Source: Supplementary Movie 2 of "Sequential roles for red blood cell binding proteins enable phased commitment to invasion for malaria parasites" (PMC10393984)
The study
The authors film live Plasmodium knowlesi merozoites, the small motile forms released when an infected red blood cell bursts (egress), as they meet fresh red blood cells. They first describe unmodified behaviour, then test what two families of parasite binding proteins do.

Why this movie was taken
It is part of the basic description of merozoite contacts with human red blood cells. It is a single transmitted-light view with no fluorescent marker; no knockout or antibody treatment is mentioned for it, and the parasite line is not stated. Purified late-stage parasites were mixed with fresh cells, diluted, and filmed in a coated channel slide at 37 °C through a 60× or 100× oil objective, at 1 frame per second. The clock printed in the frames runs from 0 to about 30 s. Scale bar 5 µm. The arrow was added by the authors: in white it points out the merozoite to follow; later colours are their own scoring of its contacts, not part of the image.

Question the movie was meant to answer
When a free merozoite meets red blood cells, how does it move relative to them, and what, if anything, happens to the shape of each cell it touches?

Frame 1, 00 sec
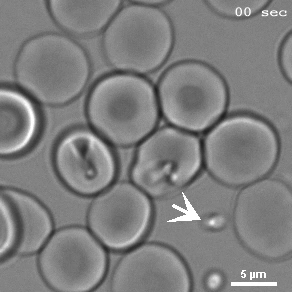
The free merozoite is an elongated cell about 2 µm long, built to find and enter a red blood cell. At its apical end, secretory organelles (micronemes and rhoptries) supply adhesins, including the DBP/EBL and RBL (NBP in *P. knowlesi*) families, which bind host receptors. Beneath its membrane, an actin-myosin motor pulls bound adhesins rearward. In other work this drives gliding, and, with firm attachment, is thought to help wrap the host membrane around the parasite before a tight junction forms and entry begins. The red cell has no motor to answer with; its spectrin-supported membrane yields and recoils, so its outline reports the forces applied to it. The movie asks whether contact brings movement across the surface, deformation, or both.

At 0 s the indicated merozoite lies in the medium, with a narrow gap between it and the nearest red cell, so no contact is evident. Most red cells have smooth, rounded outlines, flattened only where neighbours press together, a baseline for judging later changes. Two cells in the cluster differ: one is creased beside a small round body, the other is distorted around refractile bodies. These are probably other merozoites attached or entering, though a single focal plane cannot show which. Another refractile body lies free nearby, possibly a second merozoite.

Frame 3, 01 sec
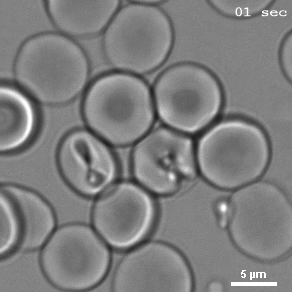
The merozoite has made its first contact with a red cell, and it does not settle end-on. It travels about 2 µm to reach the rim of the neighbouring cell with its tapered end pointing away, then turns to lie along the rim. Surface adhesins probably provide this loose first hold, but the swing could be motor-driven gliding or passive pivoting. The red cell stayed put while the gap closed, so the parasite did the travelling, by its own motion or by flow; only afterwards did the host and its neighbour drift together by 0.6-0.9 µm toward the parasite's side. The touched cell shows no clear indentation, so contact has not yet visibly deformed it.

The distorted cell in the cluster is different: its folds rearrange within a second, and its free margin is now notched beside a refractile body. Such fast, local change supports active pulling by attached merozoites over a fixed defect. In the creased cell, the small body and fold also shift, though cell rotation could contribute. The other free body has faded, probably drifting out of focus.

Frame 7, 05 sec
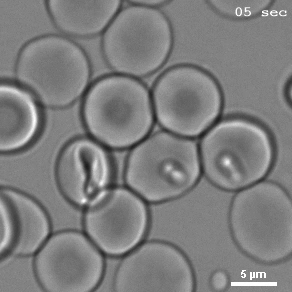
The merozoite is now gliding, and it crosses from one red cell to another without a pause. It runs along the first cell's rim, reaches the junction with the neighbour by 3 s, and is on that second cell's face by 5 s. It covers about 5 µm, a little over 1 µm per second, with the same brighter end leading. Steady, end-first travel while the host cells barely shift favours motor-driven gliding over the passive pivoting I allowed earlier: adhesins probably grip, are pulled rearward, then release. The first cell is left smooth and the second shows no clear indentation, so here traction moves the parasite rather than folding the membrane.

The distorted cell shows the contrast. Its deep creases peak around 2 s, then relax by 4 s as its notched margin rounds out, probably through spectrin recoil once pulling eases. Two refractile spots remain, perhaps one elongated merozoite rather than several. Whether it is entering is unresolved. The creased cell stays folded.

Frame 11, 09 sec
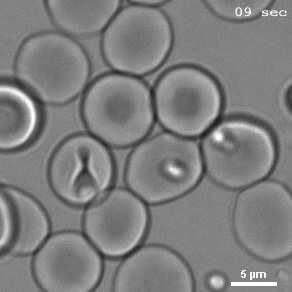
The gliding merozoite now deforms its second red cell, but only fleetingly. At 6 s, dark creases radiate from the parasite and the host cell's outline lengthens from nearly round to about 8.7 by 7.4 µm; by 7 s the face is smooth and the margin has recovered. The parasite also slows as the folds appear, from well over 1 µm per second to roughly 0.5-0.7, although the folds partly hide its tip. The motor-adhesin system probably gained a stronger grip for a moment, so traction pulled membrane at the expense of propulsion, then bonds released and the spectrin-supported membrane recoiled. The merozoite does not stay: the same bright end leads it on at about 0.8-1 µm per second, reaching the rim beside the neighbouring cells by 9 s. Deformation therefore does not commit it to entry here, and gliding and deformation can occur together.

In the previously distorted cell, the outline stays smooth while the two refractile spots merge. The merozoite may be tilting or entering; one focal plane cannot distinguish these. The creased cell broadens and its fold narrows to a waist above the round body, through pulling, cell rotation or both.

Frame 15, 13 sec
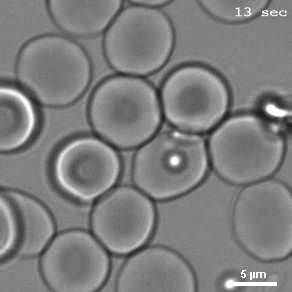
The gliding merozoite has left its second red cell and moved onto a third, so the brief deformation did not end in entry. It reaches the three-cell junction at 10 s, straddles it at 11 s, and by 13 s lies along the border between the upper cell and the previously distorted one. At roughly 1.3 µm per second, the crossing shows no obvious slowing, probably because adhesins at the front grip new membrane as rear bonds release. The third cell shows at most faint local creasing.

That cell already carries another merozoite, whose elongated image becomes a compact round spot by 10 s and stays put. This suggests one parasite turning end-on, as apical attachment requires, but does not establish entry. The creased cell loses its fold within a second, so the fold was reversible; its later bright rim may reflect rounding or tilt.

A refractile clump, perhaps egress remnants, drifts against the second cell, confounding that cell's altered margin at 13 s.

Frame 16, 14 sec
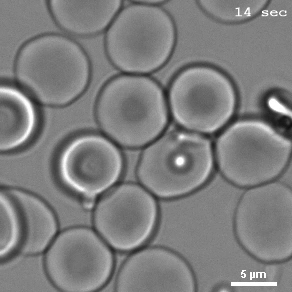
The gliding merozoite has nearly stalled on its third host cell, but without clearly folding it. The whole cluster drifts sideways by about 0.6 µm, so most of the parasite's apparent displacement is passive. Measured against the end-on merozoite on the same cell, it advances only about 0.2-0.4 µm, down from roughly 1.4 µm per second, with its bright end still in front. Dark shading runs alongside it, but no stronger than the shading that accompanied it over the smooth second cell, so it does not show a fold in this membrane. Firmer adhesion may be holding it, or squeezing against the upper cell may have slowed it, and one second cannot show whether it will stay.

The end-on merozoite holds its place, with no new deformation around it. On the formerly creased cell, a small body now protrudes beyond the rim, suggesting that its merozoite is still outside. The second cell's margin becomes a smooth facet against the refractile clump, which fits passive pressing better than a lasting effect of the glide.

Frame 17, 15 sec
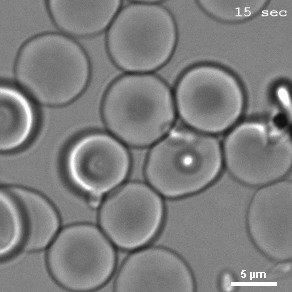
The gliding merozoite has resumed its run, so the near-stall at 14 s was a pause rather than commitment to entry. Measured against its neighbours, it advances about 1.5 µm toward the next cell junction, bright end first, while the cluster drifts the opposite way and masks much of this motion. Its front reaches the junction with a fourth cell, and a faint arc of shading now falls just inside that cell's margin, but the arc sits as far from the tip as the parasite's usual dark surround, so it does not show a dent. Probably rear adhesins have let go while the front tests a new membrane.

The second cell's smooth facet becomes a deep, sharp cleft with radiating folds beside the refractile clump. This weakens my passive-pressing explanation: a merozoite within the clump may be pulling the membrane, although the clump's turning could also drag or fold it. Because the tracked merozoite left seconds ago, a delayed effect of its glide is unlikely. The end-on merozoite stays put, with no clear sign of entry.

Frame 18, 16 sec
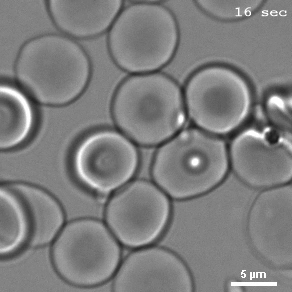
The gliding merozoite has moved onto its fourth red cell, again passing from one host to the next without a stop. Its bright leading end now lies just inside that cell's margin, having advanced about 1.6 µm relative to its neighbours, while the cluster drifts sideways. A faint spot across the junction is probably its rear, still on the third cell, so adhesins may be gripping two hosts at once. The third cell's face is smooth where the parasite passed. The fourth cell stays round, with only the parasite's own dark surround beside it, so there is no clear deformation and no sign of entry.

The second cell's deep cleft has opened into a broad, shallow hollow beneath a dark granule, probably hemozoin in an egress remnant. Because the granule moved about 2 µm toward the cell as the cleft disappeared, dragging and pressing by the clump become likelier again, though an attached merozoite is not excluded. The end-on merozoite remains in place.

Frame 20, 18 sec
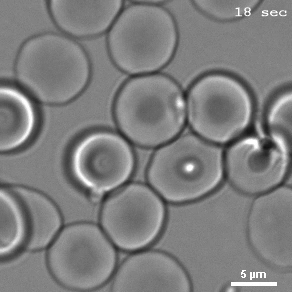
The gliding merozoite has left the third cell and now runs along the fourth cell's rim, where that cell meets the upper one. It covers nearly 2 µm relative to the fourth cell in two seconds, about equally in each, so it keeps close to its usual pace while wedged between two cells. Dark shading lies along its inner side on the fourth cell, with a fainter strip on the upper cell, but it is no stronger than the surround the parasite carries over smooth membrane. Both outlines stay round. Adhesins are therefore probably cycling grip and release fast enough to move the parasite without visibly folding either host, and there is no sign of entry.

The second cell deforms far more: its face becomes a deep, round pit ringed by folds beneath the dark granule. A merozoite there could be pulling strongly, but pressing by the clump or cell tilt could also form a cup. The refractile body alongside rounds into what looks like a red cell, so my "egress remnants" label was probably too narrow. The end-on merozoite stays fixed on the third cell.

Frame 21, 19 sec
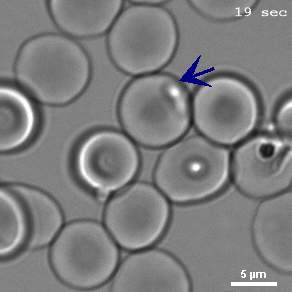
The gliding merozoite speeds up and leaves the border with the upper cell, curving along the inside of the fourth cell's margin. After allowing for cluster drift, it moves about 1.6 µm in one second, up from about 0.9, with its bright end in front and its body trailing toward the junction it left. It now lies a little over 1 µm inside the rim. Its pace has varied like this elsewhere, perhaps as adhesive bonds form and break unevenly. The upper cell's faint shading disappears as the parasite departs, and what remains beside it on the fourth cell is no more than its usual dark surround. That cell remains round, so grip here produces movement without visible deformation, the reading the authors' changed arrow also gives, and there is no sign of entry.

The second cell's deep pit has vanished within a second, leaving an oblique fold beside the sharply focused granule. Such rapid reversal shows elastic recoil or tilting, but does not reveal whether the clump or a merozoite supplied the force. The end-on merozoite remains fixed.

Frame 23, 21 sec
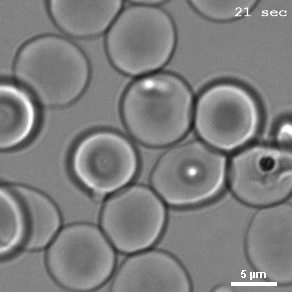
The merozoite keeps gliding on the fourth cell, tracing an arc a little over 1 µm inside its rim and roughly parallel to it. Relative to its host, it covers a little over 3 µm in 2 s, with the second half the faster at about 2 µm per second, and its body swings round behind the same bright end. This kept alignment fits motor-driven gliding, with the cell's edge curvature or the parasite's own asymmetry possibly steering it. The dark band travelling beside it is no deeper than the surround it carried over the smooth second cell, and the outline stays round, so traction here moves the parasite without a fold that can be distinguished. It is nearing the junction with a fresh cell, with no sign of entry.

The second cell's folds shorten and rearrange as the granule shifts over its face, still without revealing the force's source. The end-on merozoite moves only with its host.

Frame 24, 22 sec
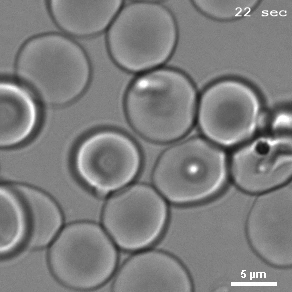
The merozoite keeps gliding along the inside of the fourth cell's rim and passes beside the junction with the fresh cell without crossing it. After allowing for cluster drift, its bright end advances about 1.1 µm, little more than half the previous second's distance. The dark band on its inner side now runs into the host's darker central dimple, which makes it look longer, but it is no deeper than before. Rear adhesins may be holding a little longer and slowing the parasite; the outline stays round, with no clear fold and no sign of entry.

The second cell is now more strongly distorted: its fold deepens and its lower margin flattens obliquely as the cell below moves up with it by more than 1 µm. The granule shifts the same way, so dragging by the clump is the simpler explanation. However, a small refractile spot appears near the fold, and a pale body is visible in the gap beside the adjacent red cell. Either could be a merozoite, or a membrane pucker or remnant. The end-on merozoite remains fixed.

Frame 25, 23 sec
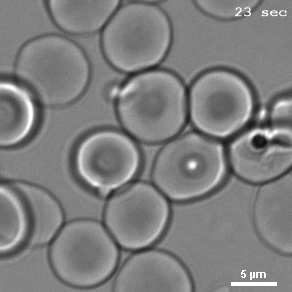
The merozoite has run out to the fourth cell's free edge, and its front now projects beyond the rim into the medium while its rear still lies over the host. After allowing for cluster drift, its bright end advances about 2.3 µm in one second, clearly faster than before. The dark band moves away with it and the host's central dimple looks round again, leaving only narrow shading along each side of the rear. Rear adhesins probably released as the parasite surged forward. The front may be curling around the edge or losing its hold; the round host outline gives no sign of entry.

The second cell's small refractile spot is gone and its fold shortens beside the granule, so that spot was more likely a pucker than a merozoite. The pale body in the gap beside the upper cell becomes brighter and sharper, consistent with a merozoite coming into focus, though debris remains possible. The end-on merozoite stays fixed.

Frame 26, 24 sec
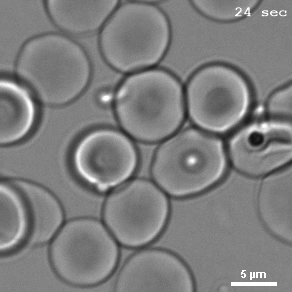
The merozoite now straddles the fourth cell's free edge, with its front in the medium and its rear still over the host. Its bright end moves outward by about 1 µm after allowing for cluster drift, less than half the previous second's advance, as expected if gliding falters once fewer adhesins have membrane to pull against. A second spot just inside the rim lies about 1.8 µm behind the front, close to one body length, so it is probably the parasite's rear and the parasite has not detached. The host is round and smooth, so this long contact has left no lasting deformation and no sign of entry.

The second cell's fold lengthens into a broad furrow from the granule as its lower margin flattens, with the force's source still unresolved. The pale body stays in the gap and moves with the neighbouring cells, so it is attached or trapped rather than gliding. The end-on merozoite stays fixed inside the same dark ring as before, but its bright centre has begun to dim, which could mean a small tilt, sinking or the start of entry.

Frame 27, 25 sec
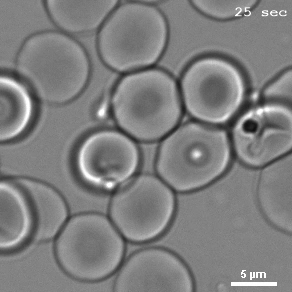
The merozoite has kept its hold on the fourth cell and swung round onto the outside of its free edge instead of drifting off. At 24 s its front pointed out into the medium. Now it lies almost along the rim, tail trailing, with its bright end about 1.6 µm further on relative to the host and heading for the formerly creased cell. Rear adhesins probably kept hold while the motor or passive pivoting turned the body. The spot inside the rim is gone and the membrane there is smooth, as expected if it was the parasite's rear, now drawn outside. There is no sign of entry.

The creased cell folds again, but beside its own rim-attached body and opposite the approaching merozoite, which has not reached it. This favours renewed local pulling by an attached merozoite, though cell tilt could contribute.

The second cell's furrow branches and bends as the granule moves toward its margin, again consistent with dragging by the clump. The end-on merozoite stays put on its host and dims a little more; its dark ring resembles the surround of the gliding merozoite, so it is not evidence of a dimple.

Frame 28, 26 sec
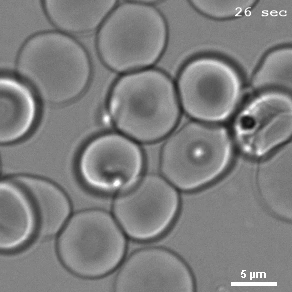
The merozoite keeps its grip on the fourth cell and moves along the outside of its rim toward the junction with the creased cell. Allowing for drift, its bright end advances a little over 1 µm, slower than in the last second. An elongated bright patch now lies just inside the rim behind it. This is probably the trailing body tilted over the edge, or membrane drawn up beside it. The host's central dimple looks darker and less even, consistent with mild traction, but the outline stays round, without signs of entry.

In the creased cell, the rim-attached body shifts inward by about 0.8 µm relative to its host as the adjoining fold deepens into a hook. Active pulling by an attached merozoite fits this, though tilt remains possible.

The second cell narrows around one long oblique fold, and two bright puckers or bodies appear at its lower margin. The pale body is no longer distinct as the gap closes, so its identity stays open. The end-on merozoite and its ring remain fixed.

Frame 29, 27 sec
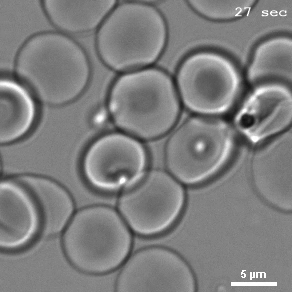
The merozoite's hold on the fourth cell is loosening, and its run toward the creased cell has stalled. Its bright end shifts about 0.7 µm almost straight out from the rim, leaving a slim gap, and its image broadens as if the body were tilting. Front adhesins have probably lost their membrane, so the motor has nothing to pull against there. The patch inside the rim is fainter but still present, so a rear tether or a relaxing pucker remains possible. The host's dimple evens out and its outline stays round, consistent with released traction and no sign of entry.

The second cell's two bright spots give way to one sharp corner where its long fold meets the lower margin, favouring membrane puckers over merozoites. The cell shifts upward past the lagging granule, fitting drag by the clump, without excluding an attached merozoite.

The creased cell keeps its hooked fold beside its rim-attached body. The end-on merozoite and its ring travel with their host, so that attachment holds.

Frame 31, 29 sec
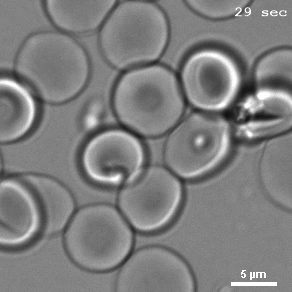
The merozoite has let go of the fourth cell after a contact of about 12 s. By 28 s the patch inside that cell's rim is gone and the gap has widened; by 29 s clear medium separates them. Rear adhesins probably released, leaving a smooth, rounded host without entry. The stall at 27 s was brief: the bright end moves close to the formerly creased cell by 28 s, then shifts sideways just outside its rim. Drift or renewed gliding could explain this, and contact is uncertain as the parasite blurs out of focus.

That cell's hooked fold becomes an open notch, but beside its own rim-attached body, still favouring local pulling there.

The second cell loses its sharp corner by 28 s, then folds around a deep slit as the granule loses definition. Rolling with the clump or pulling by attached merozoites could do this. The end-on merozoite stays fixed, so firm attachment is supported. Its bright centre keeps dimming and is now less than half as strong as when it first turned end-on, while red cell rims elsewhere keep their contrast. Early entry could do this, but so could tilting of its host.

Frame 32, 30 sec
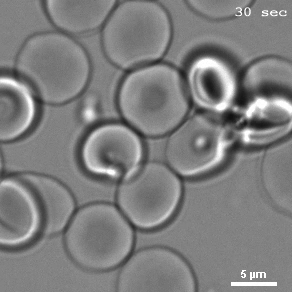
The merozoite is being carried rather than gliding. It shifts about 0.9 µm, tail first, reversing the bright-end-first order of its earlier runs, and the formerly creased cell shifts almost equally. Its bright end still faces that cell's rim, so a weak adhesin tether is possible, but shared flow would do the same. The rim there stays smooth. The clip thus closes with four red cells contacted in turn, one clear and brief folding, in the second cell, and no visible entry by this parasite.

The upper cell narrows from about 7 to 6 µm and its dimple becomes a dark slot, probably because the neighbouring clump tips it toward edge-on. The third cell's margin facing the clump bends inward, with a short spur reaching toward the second cell. Membrane adhering to the clump or an attached merozoite could cause this. The end-on merozoite stays in its ring and is dimmer again, which fits early entry or its host's tilt, so its stage is unresolved. The creased cell's notch shrinks slightly beside its own attached body.

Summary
A *P. knowlesi* merozoite probably grips red cells with surface adhesins and pulls them rearward with its actin-myosin motor. Traction can then move the parasite, fold the host membrane, or both, while the host's spectrin-supported membrane recoils. The tracked merozoite touched its first cell within the first second, was on a second by 5 s, a third by 13 s and a fourth by 16 s. It mostly travelled with the same bright end leading, at about 1-1.5 µm per second, near the 1.1 µm per second reported for gliding *P. knowlesi* merozoites [PMC13212327]. It clearly creased only the second cell, at 6 s. It paused on the third at 14 s, ran along the inside of the fourth cell's rim at 18-22 s, straddled its edge at 23-24 s, swung along the outside by 25 s, separated by 28-29 s and was probably carried passively at 30 s. Meanwhile, a cell folded at 0-2 s smoothed by 4 s; the merozoite on it looked end-on from 10 s and gradually dimmed. Another cell refolded beside an attached body at 25-30 s.

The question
The movie answers this well for motion: the merozoite glides along rims and across faces, passing between neighbouring cells without committing to one (1-27 s). Deformation is brief and reversible. The second cell creased and lengthened at 6 s and recovered by 7 s. The first, third and fourth showed no fold stronger than the parasite's own dark surround, and the fourth stayed round throughout. The authors' arrows agree: they score the contact at 6 s as gliding with deformation and that at 19 s as gliding without it. Gliding therefore does not require visible deformation, the two can coincide, and neither led to visible entry. In *P. falciparum*, strong deformation is what correlates with invasion [PMC4344246]. The clump confounds the second cell's distortion from 13 s. One focal plane at one frame per second leaves shallow dimpling, membrane grip and final detachment uncertain.

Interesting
1. The merozoite slowed to roughly 0.5-0.7 µm per second as it folded the second cell (6 s), then recovered, yet its pause on the third cell (14 s) came without a clear fold. Firm grip may divert motor force from propulsion to pulling, but slowing alone does not show it. Confidence: moderate for the pattern, low for the cause. Test: film faster on isolated and touching cells, with adhesin-blocking antibodies or an actin inhibitor.

2. The third cell's deformation ended before its merozoite appeared end-on and stayed fixed from 10 s. Its bright centre then dimmed to about a third of its early strength by 30 s. In the study's first movie, a merozoite fixed at a red cell's rim faded in a similar way over roughly 12 s, so this may be early entry; host tilt could also contribute. Confidence: high that it stays fixed and dims, low for the stage. Test: film longer in three dimensions with membrane and tight-junction (RON) markers.

3. The creased cell lost its fold at 10 s, then folded again beside its rim-attached body at 25 s, suggesting repeated pulling by one parasite; tilt could mimic this. Confidence: low to moderate. Test: combine fast volumetric imaging with calcium and apical-secretion reporters.

